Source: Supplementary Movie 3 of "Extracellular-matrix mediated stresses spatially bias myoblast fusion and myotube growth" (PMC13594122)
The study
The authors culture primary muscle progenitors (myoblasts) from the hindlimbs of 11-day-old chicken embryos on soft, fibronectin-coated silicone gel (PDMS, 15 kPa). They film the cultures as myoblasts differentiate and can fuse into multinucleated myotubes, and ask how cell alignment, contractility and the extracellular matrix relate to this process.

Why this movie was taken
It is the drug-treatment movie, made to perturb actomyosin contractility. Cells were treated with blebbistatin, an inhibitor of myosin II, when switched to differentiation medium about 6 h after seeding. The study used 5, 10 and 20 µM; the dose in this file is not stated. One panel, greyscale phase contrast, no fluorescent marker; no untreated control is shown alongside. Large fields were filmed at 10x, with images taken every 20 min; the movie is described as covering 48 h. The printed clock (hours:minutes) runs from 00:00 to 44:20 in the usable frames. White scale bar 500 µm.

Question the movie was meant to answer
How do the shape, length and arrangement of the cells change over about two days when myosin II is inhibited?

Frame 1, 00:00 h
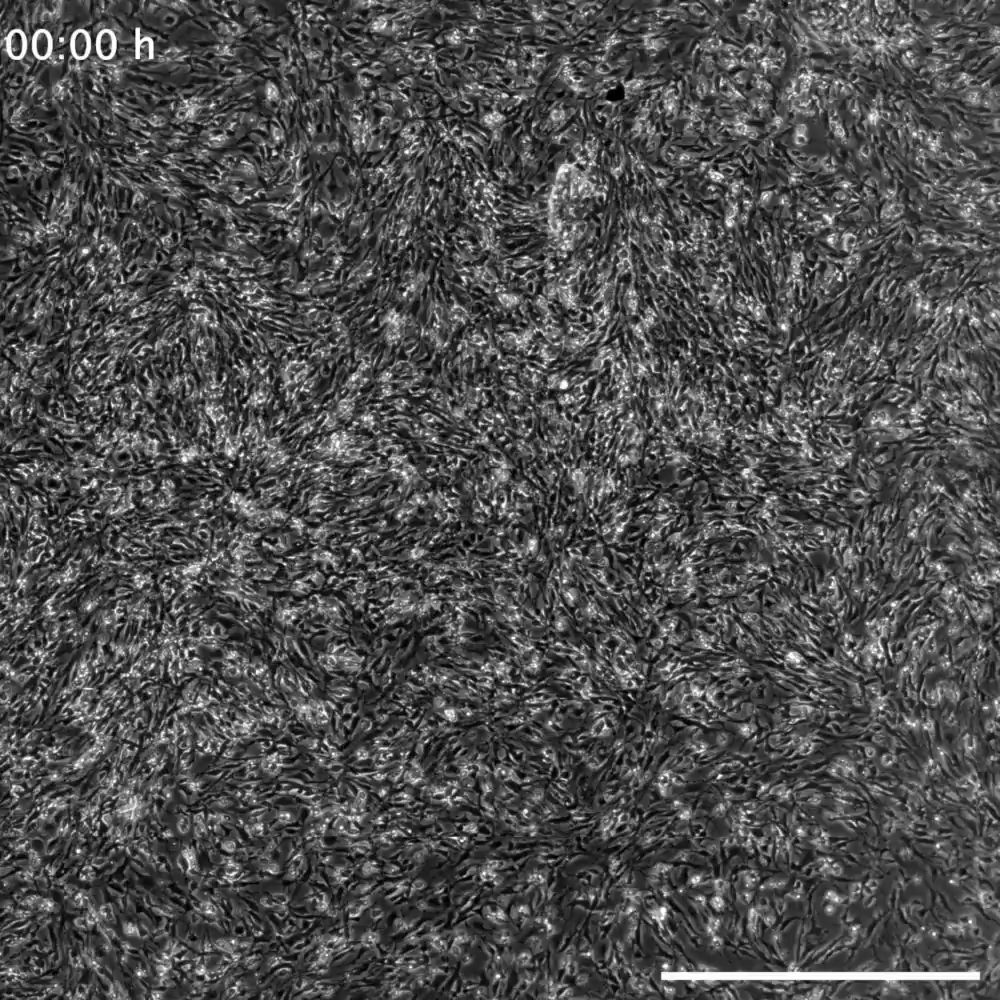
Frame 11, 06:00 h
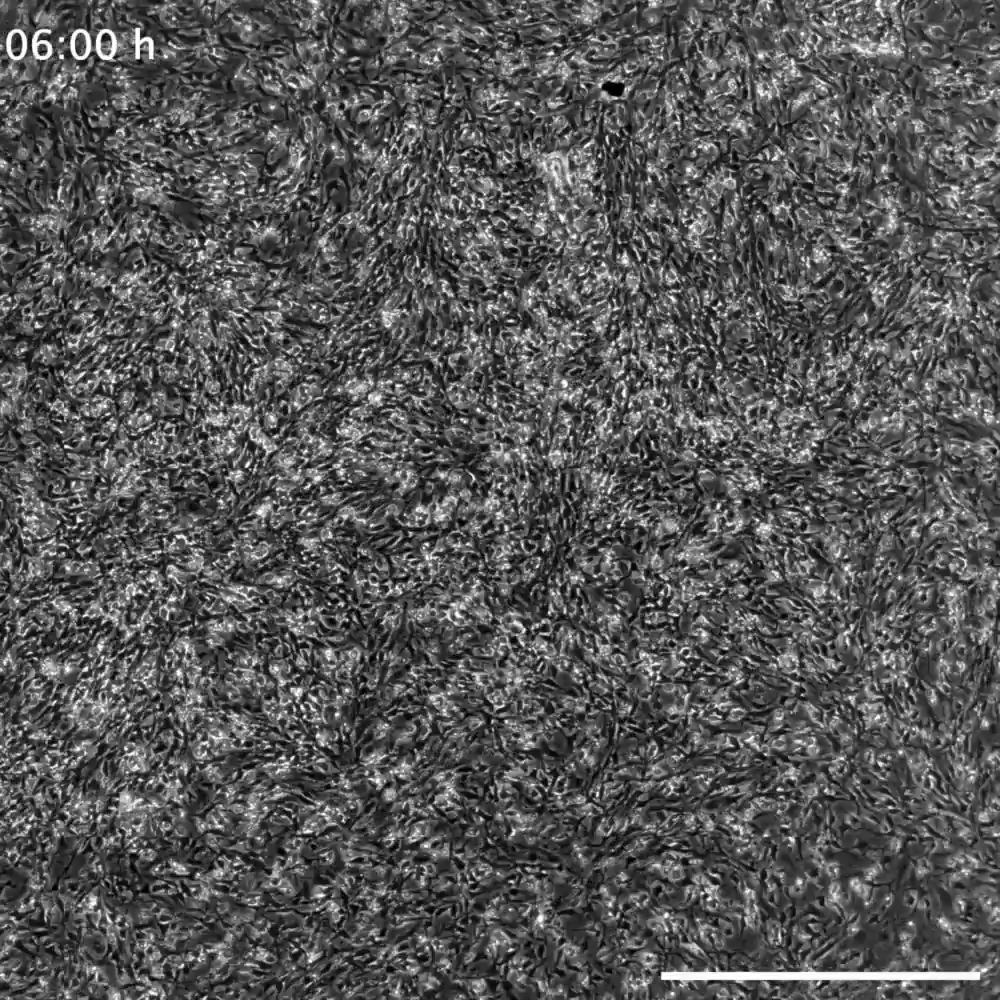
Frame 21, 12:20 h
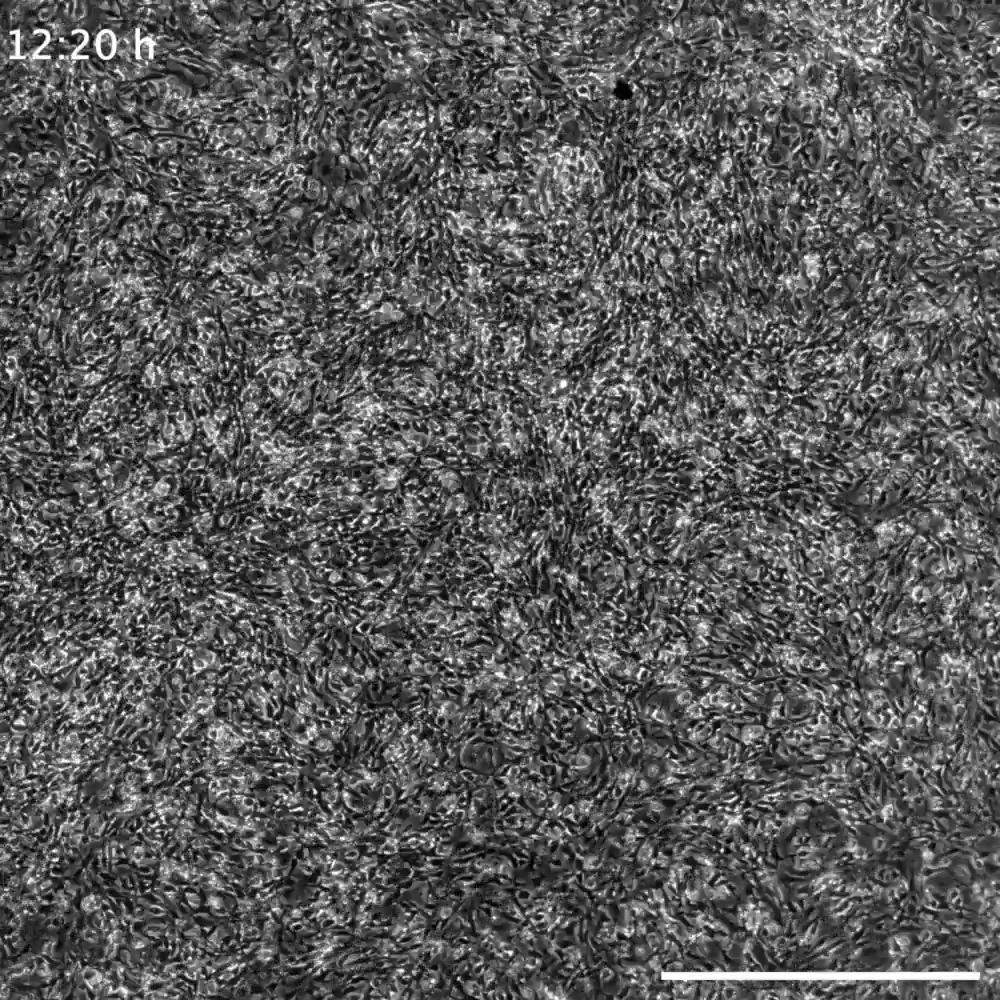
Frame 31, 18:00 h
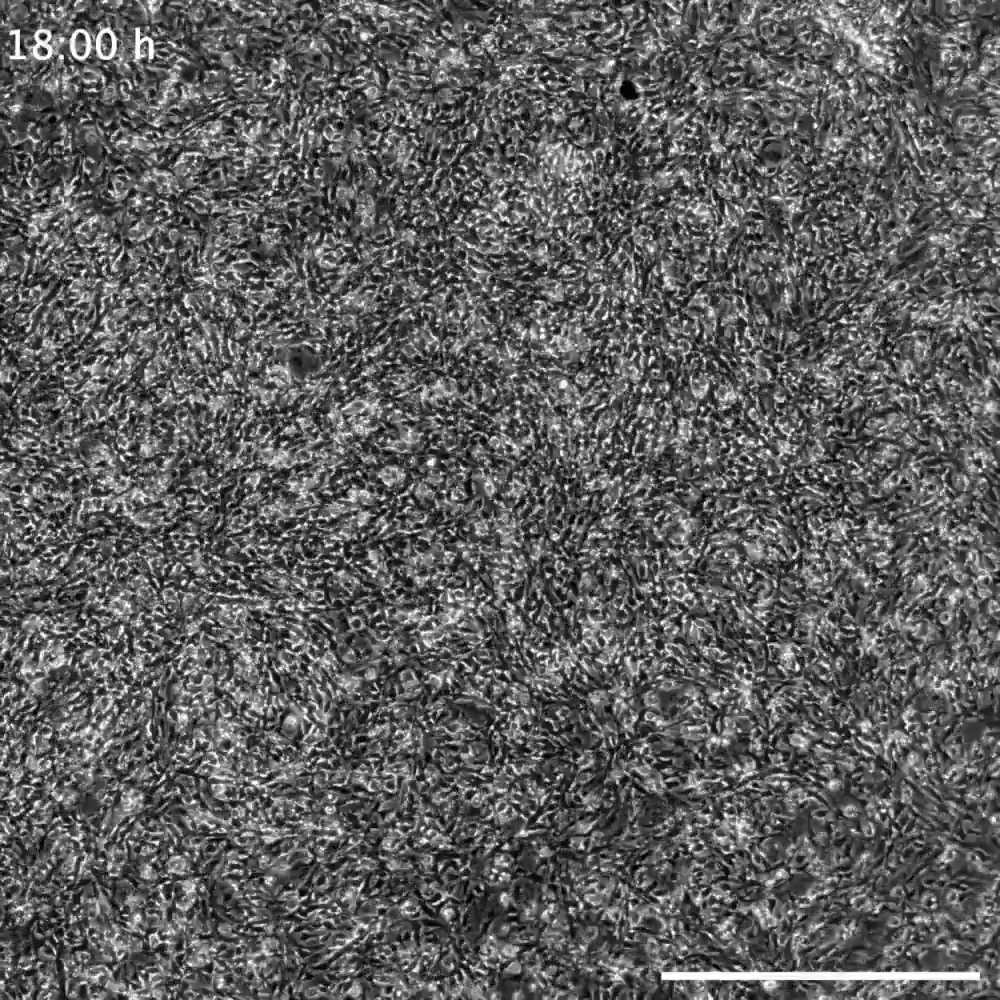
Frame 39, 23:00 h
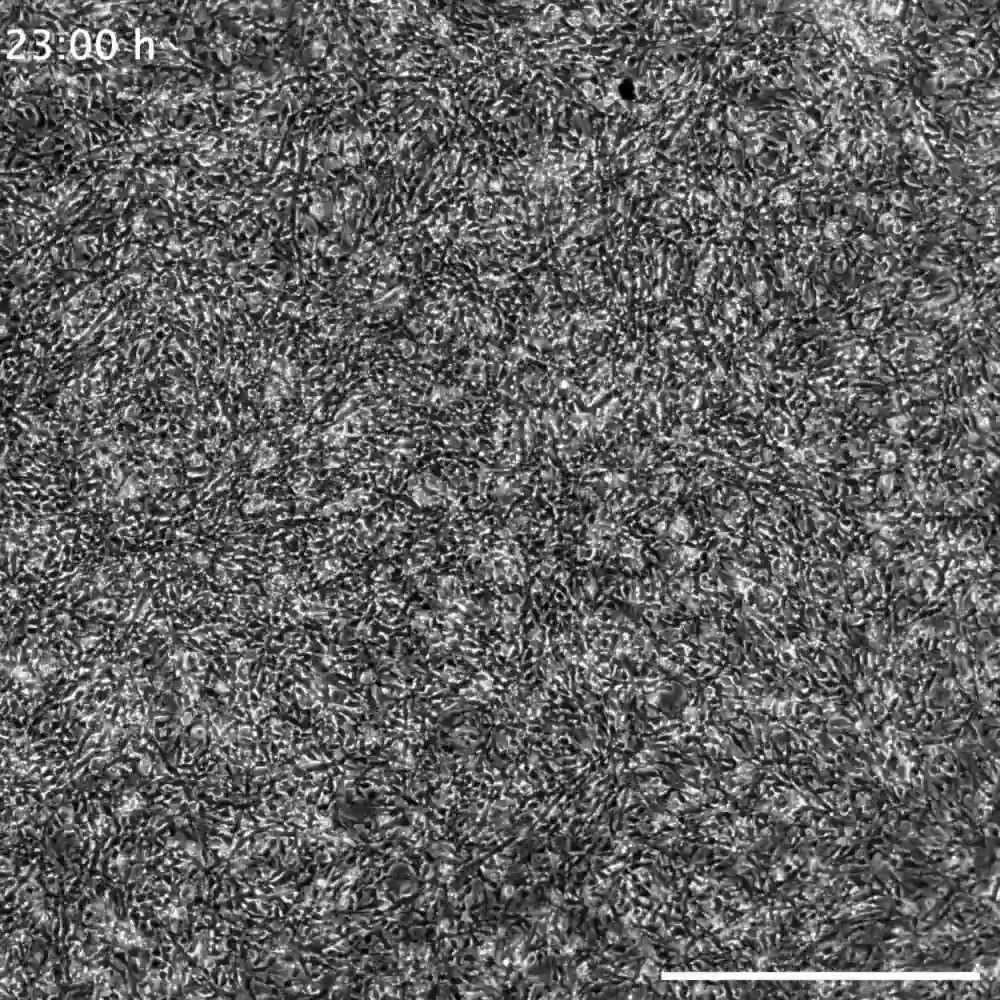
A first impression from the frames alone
A stream of aligned cells dissolves, then long strands appear in the same place with the same direction. Frames: short spindles form a vertical stream here early (clear at 04:00 to 12:20). The notes found it hard to trace by 23:00. From about 29 h slender vertical strands lie in the same band, and by 39:00 to 44:20 some of the thickest tubes in the field run along it. Cells had exchanged many times in between. Inference: direction may be stored outside individual cells, for example in fibronectin fibrils laid down early, and read later by fusing cells. Continuous crowding order too weak to see by eye is the main alternative.

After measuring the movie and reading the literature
Muscle cell direction persists partly, without rebirth
In one drug-treated muscle culture, 25 of 66 patches kept roughly their early cell direction to the end, mostly without ever losing it, and patches that did lose it regained it no more often than chance, so the film gives no need for a hidden store of direction.

Muscle precursor cells given a myosin II inhibitor were filmed for 44 h. The first reader saw a vertical stream of cells fade by 23 h and vertical tubes appear in the same place, and suggested that direction was stored outside the cells.

First, what went against that. Across 66 non-overlapping boxes, 21 had lost their early direction by mid-film and only 3 of those 21 regained it, no more than chance. Late tubes in the band match early direction no better than in other bands, though my mask missed the thickest tube. The cause could not be tested: this movie shows no matrix, cells are too dense to track, the dose is unstated and there is no second blebbistatin movie.

What is seen. The stream is real and vertical early and late. In between it weakens from about 0.11 to 0.075, at the median or above of random bands, and stays within 2 degrees of its early axis. It is lost only briefly near frames 47-51, when contrast drops and the field shifts. The whole field shows a similar dip in order near 24 h. Early and late fields correlate at 0.38, above shifted controls. Persistence is partial: 25 of 66 boxes end near their early axis, about 15 being expected by chance; 19 of the 25 kept it in the middle; 20 of 66 end far from it. The reader's longer band is average. A mosaic seam crosses it at x = 547; masking seams keeps the field result, but the part right of the seam has only ordinary coherence.

Does early direction say more about the end than the middle does? Mostly no: five of six middle windows gave partial correlations within their null. One, overlapping the contrast drop, was slightly above (0.126 against 0.114). All six were positive, and early correlations flatten after 25 h, so a small fixed component remains possible.

The simplest reading is slow, continuous drift of cell order made visible again by elongation and fusion. That cells rather than matrix carry it is inference.

Two movies without the drug also keep orientation, with no mid-film dip. The source paper already shows matrix restoring orientation after reseeding and fibronectin disordered at 10 and 20 uM blebbistatin; drug stress is much reduced. Matrix as memory is in earlier work. What remains new is small: partial persistence of direction in one blebbistatin movie.

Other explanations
1. Direction stored in early fibronectin and read after cell order is lost (about 12%). FOR: reseeding without drug shows matrix can do it; local texture correlation falls to 0.02-0.09 within 6-9 frames (texture turnover, not cell tracking); one of six partials above null. AGAINST: 3 of 21 lost boxes returned, no more than chance; fibronectin order is reduced at 10 and 20 uM, though not significantly at 5 uM.
2. Stitching seam makes the band (about 8% as sole cause). FOR: persistent seam at x 547 in the band; right of it the stream box has only ordinary coherence (0.083, 0.071, 0.041, 0.063, 0.075; 21st-61st percentile). AGAINST: that part still keeps 86 to 92 deg; excluding seam strips leaves field r at 0.44; the strip x 500-540 away from the stream shows no vertical bias (0.053, 0.008, 0.006, where vertical would be negative).
3. Chance choice of a striking band (about 10%, and partly true alongside the best reading). FOR: 25 of 66 boxes persist against about 15 expected, so single matches are common; longer boxes are average.

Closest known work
Nearest: PMC13594122 (source; opened): same cells, lasting orientation, and matrix that restores it after reseeding. Left as new: only that local direction partly persists over 44 h in one blebbistatin movie (25 of 66 boxes).
PMC10019763 (opened, passages): C2C12 contractile nematic; cell-made matrix holds some +1/2 defects still while cells move. Differs: non-differentiating cells, no tubes; no blebbistatin passage returned.
PMC6816557 (opened, passages): fibroblast-matrix model in which deposited matrix is a temporal memory. Differs: fibroblasts and simulation, no fusion.
PMC7005302 (abstract opening only, not opened): Schwann cells organised by oriented fibronectin.

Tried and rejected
Dissolve-and-return as a general event: 3 of 21, 2 of 12, 2 of 18 boxes, not above chance. Seam as sole cause: not supported. First tube test failed its positive control (0.006), I suspect an axis-order fault in the library Hessian; discarded and rewritten (control 0.78). Drift script crashed once; NaN strip statistic redone. Six searches, titles and abstracts only, found no report of direction persistence under blebbistatin in myoblasts. Not run because impossible here: cell tracking (too dense), matrix imaging, removal and reseeding, dose comparison.

